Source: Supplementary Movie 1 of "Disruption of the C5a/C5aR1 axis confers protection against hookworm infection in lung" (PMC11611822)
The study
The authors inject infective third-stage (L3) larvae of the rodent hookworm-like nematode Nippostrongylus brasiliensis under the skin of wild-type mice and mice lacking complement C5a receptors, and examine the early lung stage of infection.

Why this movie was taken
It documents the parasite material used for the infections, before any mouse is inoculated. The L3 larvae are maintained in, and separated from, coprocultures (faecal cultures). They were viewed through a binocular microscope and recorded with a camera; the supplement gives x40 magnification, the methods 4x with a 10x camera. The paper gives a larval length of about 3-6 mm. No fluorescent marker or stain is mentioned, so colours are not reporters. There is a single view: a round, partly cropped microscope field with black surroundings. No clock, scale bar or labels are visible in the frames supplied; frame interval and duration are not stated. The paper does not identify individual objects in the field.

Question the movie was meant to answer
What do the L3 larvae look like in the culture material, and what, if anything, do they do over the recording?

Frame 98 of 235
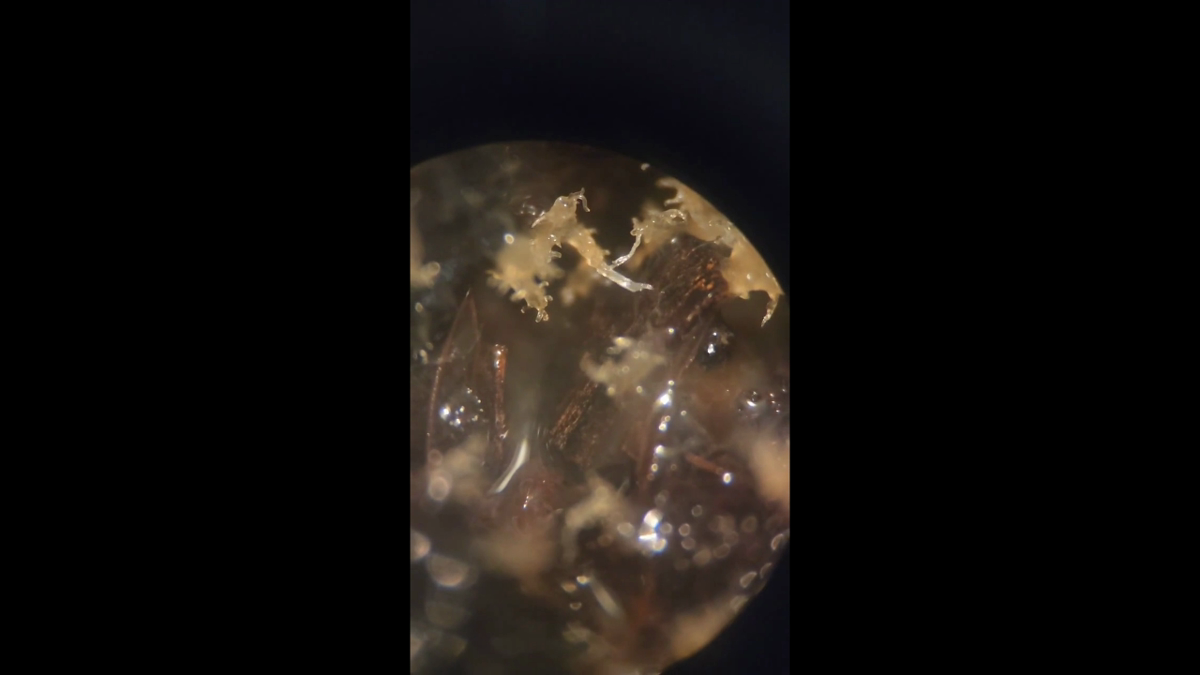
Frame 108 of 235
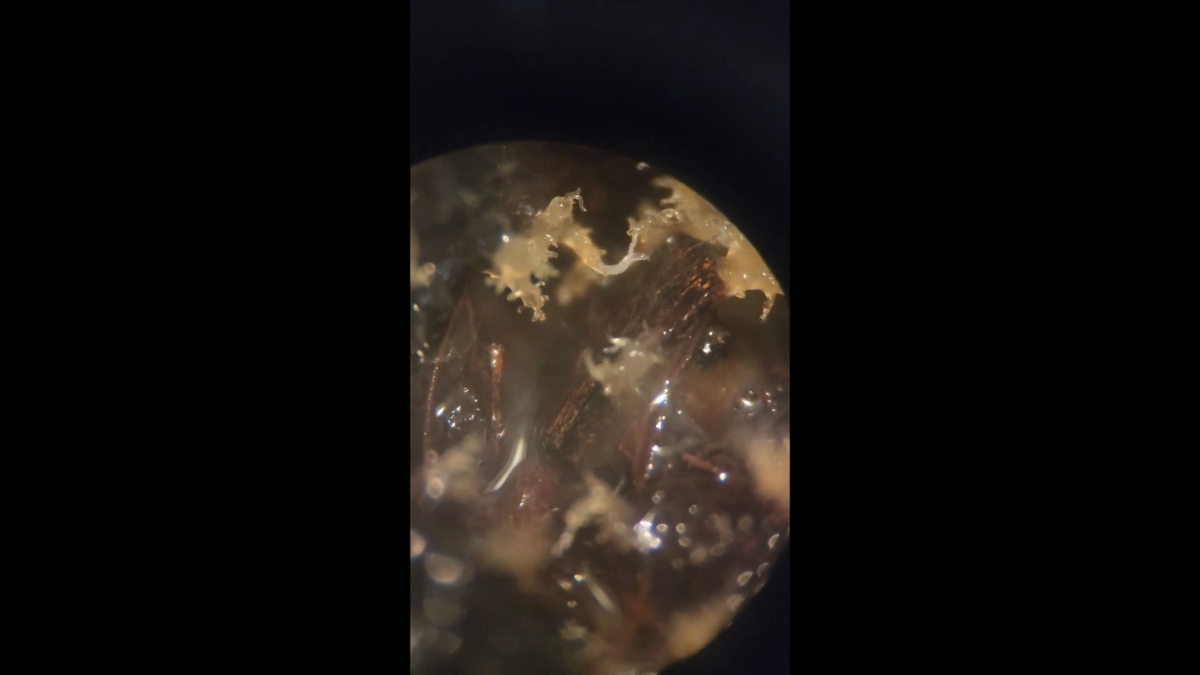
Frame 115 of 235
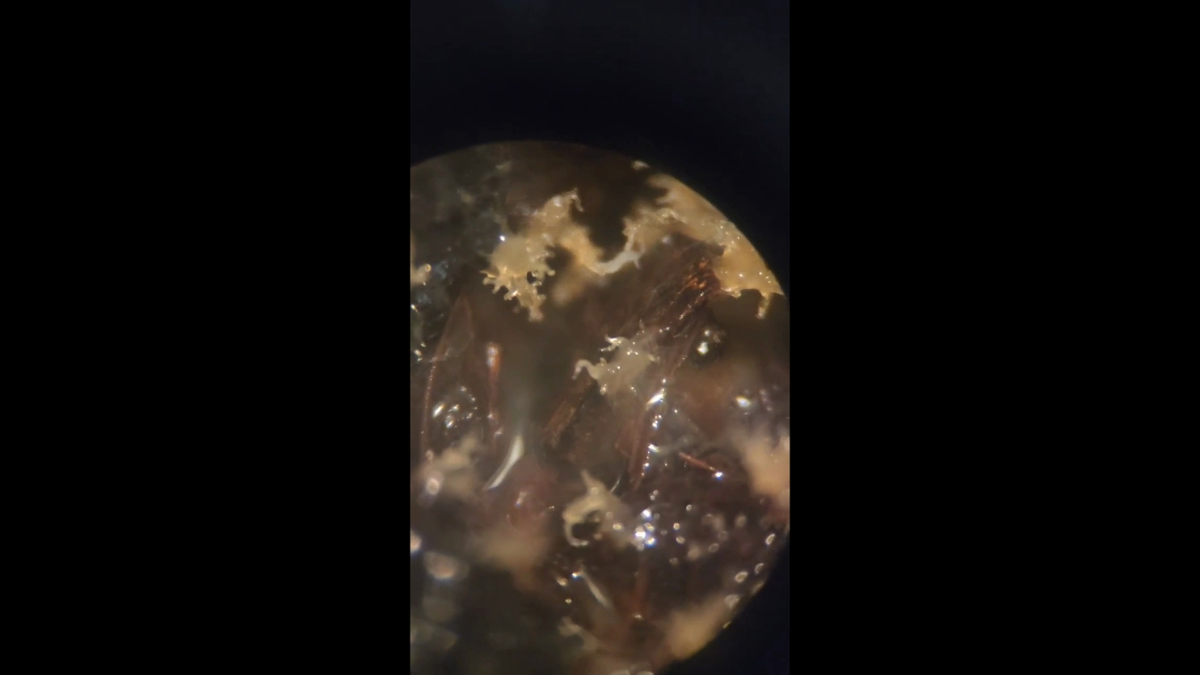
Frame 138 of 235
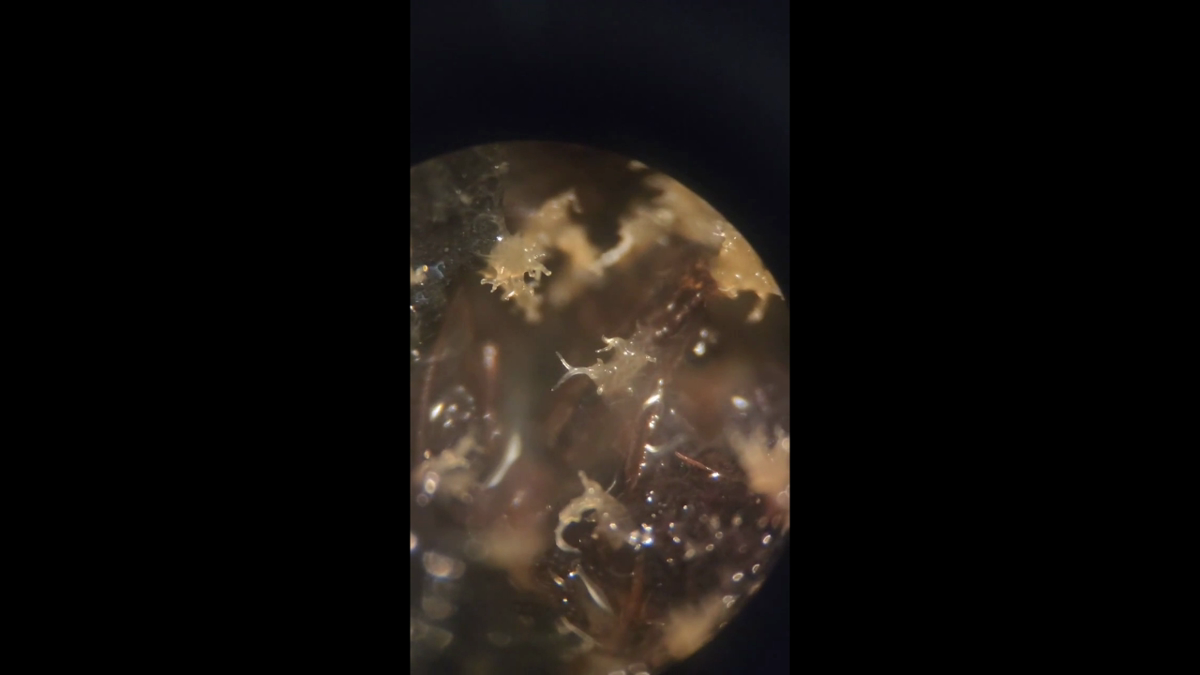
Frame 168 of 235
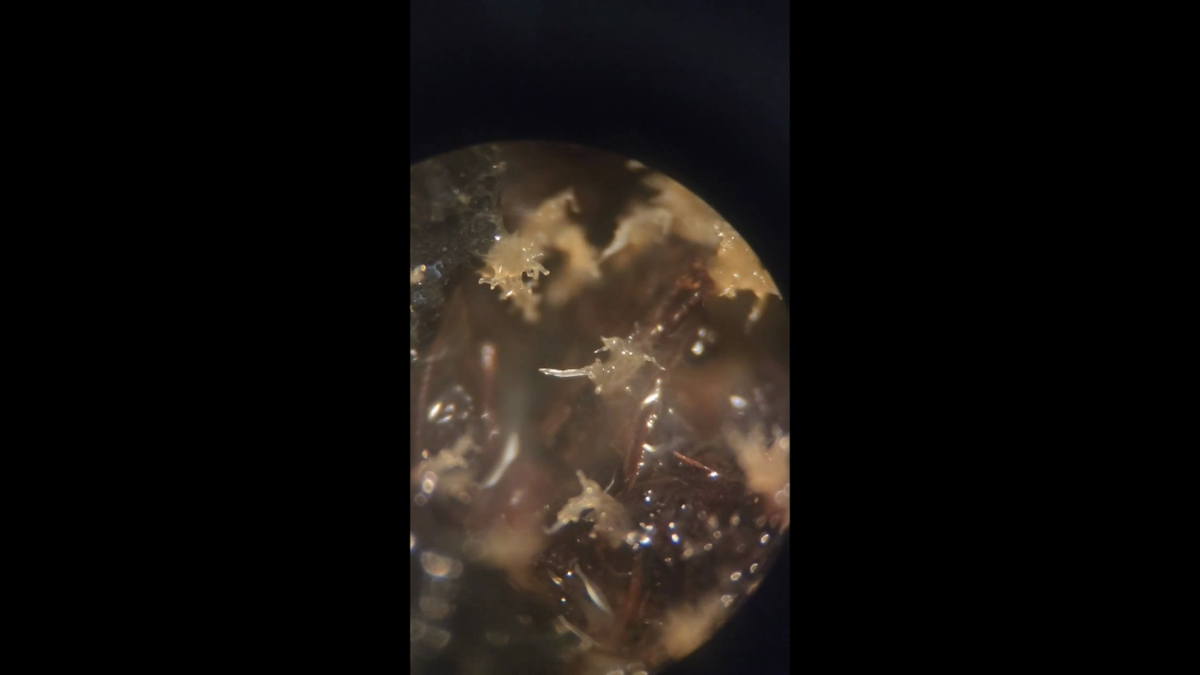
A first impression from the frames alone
A whole bundle of larvae appears to change clumps after touching a neighbouring strand. The bundle hanging from the left-hand clump sweeps up beside the right-hand clump's strand (98-101) and is fused with it by 107. It becomes one straight band (121-154), tapers at its left end (161-168), parts there by about 174 and stays with the right-hand clump. When focus returns (214-221), the left-hand clump has only short beaded tips and the right-hand arm is a broad lobe with a slender tip. Nictation is usually described as a way to reach a host. Here it seems to redistribute larvae between aggregates, with no host present. That several bodies crossed is inference, because blur covers the transfer.

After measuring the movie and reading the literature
Worm bundle may have switched clumps, seen once
In one event, a rope of infective worm larvae waving from one clump closed onto a strand already linking it to the next clump, then lost its link to its own clump; larvae probably crossed, but they could not be counted and some may have gone back.

The decisive tests, counting bodies on both sides with two-colour larvae or focal stacks and seeing the event again, cannot be run on this movie. The mass balance that could be run does not close. What follows rests on one event.

Infective larvae of Nippostrongylus brasiliensis sit on faecal culture as cream clumps that wave single bodies and thick ropes. One rope hangs from the left upper clump. A strand from the right-hand clump is joined to the left clump's tip from frame 1, so the rope's later meeting with it is not first contact.

At 98-106 the rope bends up beside the strand with a dark slit between them; at 107 the slit is gone. Its tips then lie past the junction (108-117), and one broad band fills the gap (119-155). The band narrows at a fixed neck near its left end, from 11 to 4 pixels between frames 136 and 163, and has visibly parted by 171. The hanging region falls from 402 to 41 bright pixels. This much is seen.

Did larvae change clumps? Before and after at matched focus, the right lobe, strand excluded, grew from 493 to 684 pixels (+39%), while control regions changed by -3 to -5%. At 158-170 the pale material is wide on the right and thin on the left. Both favour transfer. Against it, the two arms together lost 25% of their area. The right strand shortened and may have supplied much of the gain. The lobe was already brightening before the event. The left body's -6% is no different from controls. Three other arms, which touched nothing, all withdrew into their own clump (3 of 3), so a band that simply divided, each part going home, remains a serious rival (about 0.35). I put some net transfer at about 0.55 and transfer of several larvae at 0.45.

Cause is untested. Closure within one frame step suggests water tension, as shown for C. elegans dauer bundles that coalesce and divide (PMC6379388); climbing is not excluded. Nothing tests whether waving serves to redistribute larvae.

The paper uses the movie only to show its larvae. The passages read, the movie legend and all four main figures do not show or mention the event. N. brasiliensis is known to nictate often (PMC4133384). What is left as new is a single coalescence and parting of larval ropes between clumps in this parasite, not found in ten searches, though work on nematode towers that I recall could not be retrieved. It is a new case of a known kind.

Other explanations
1. The band divided at the neck: left larvae withdrew into the left clump and the right strand into the right (about 0.35, wholly or mostly). For: 3 of 3 non-touching arms withdraw into their own clump; the neck stays put, as in a splitting band; the right strand shortened; such withdrawal need not enlarge a deep clump. Against: at 158-170 the pale material is wide on the right and thin on the left; the left stub shrank and the left body did not swell (-6%, like the controls).

2. Only liquid crossed (about 0.05). For: closure looks capillary. Against: the splayed tips look like worm ends and the whole bundle is gone from the left.

3. Focus or parallax artefact (<0.05). For: refocusing overlaps the event. Against: matched-focus comparison and controls.

4. The bundle was already attached to the right-hand strand (compatible with the main reading, about 0.1 as a full alternative). For: the neck joins both at the bundle's base from frame 1. Against: until about 107 the bundle's broad base is continuous with the left tip.

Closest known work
NEAREST OPENED: PMC6379388 (Sugi 2019, passages). Crowded C. elegans dauers form bundle-shaped aggregates whose network repeatedly coalesces and divides in about 100 s, with attachment driven by surface tension of the water around the worms. Same: bundles that merge and divide. Differs: C. elegans, networks on glass or lids, no ropes between raised clumps. Left as new: one such coalescence and parting between clumps of a skin-penetrating parasite's larvae.

PMC4133384 (passages): N. brasiliensis infective larvae nictate often. Same species and stage; no bundles or transfer in the passages retrieved.

PMC10495593 (passages): tubificine worm blobs merge and grow pseudopods that gain members and pull the blob. Unrelated aquatic worms.

PMC7202895 and PMC6522220, passages: C. elegans aggregation on flat surfaces.

PMC10940270: aggregation of insect-parasitic nematodes in sand. PMC10393159, PMC12557510: nictation scoring and jumping; no bundle transfer in passages read. PMC10676818 and PMC5561207: no match for the words searched.

From memory, not retrieved and not tested: towers and gap-bridging in Caenorhabditis and Pristionchus dauers, which may be closer still.

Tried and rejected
Corridor centroid as proof of rightward movement: shifts only about 3 px and is confounded by loss on the left. Mass balance by projected area: fails, -25%. Left-body shrinkage as evidence: withdrawn, since controls change as much. Comparison of 52-61 with 228-235: rejected, because the same regions change with no event across the camera shift. Thinnest-point tracking: a fixed neck does not tell crossing from division. Body counting: not resolvable. Not runnable: two-colour larvae, focal stacks, replication. First kymograph run failed on memory and was redone.

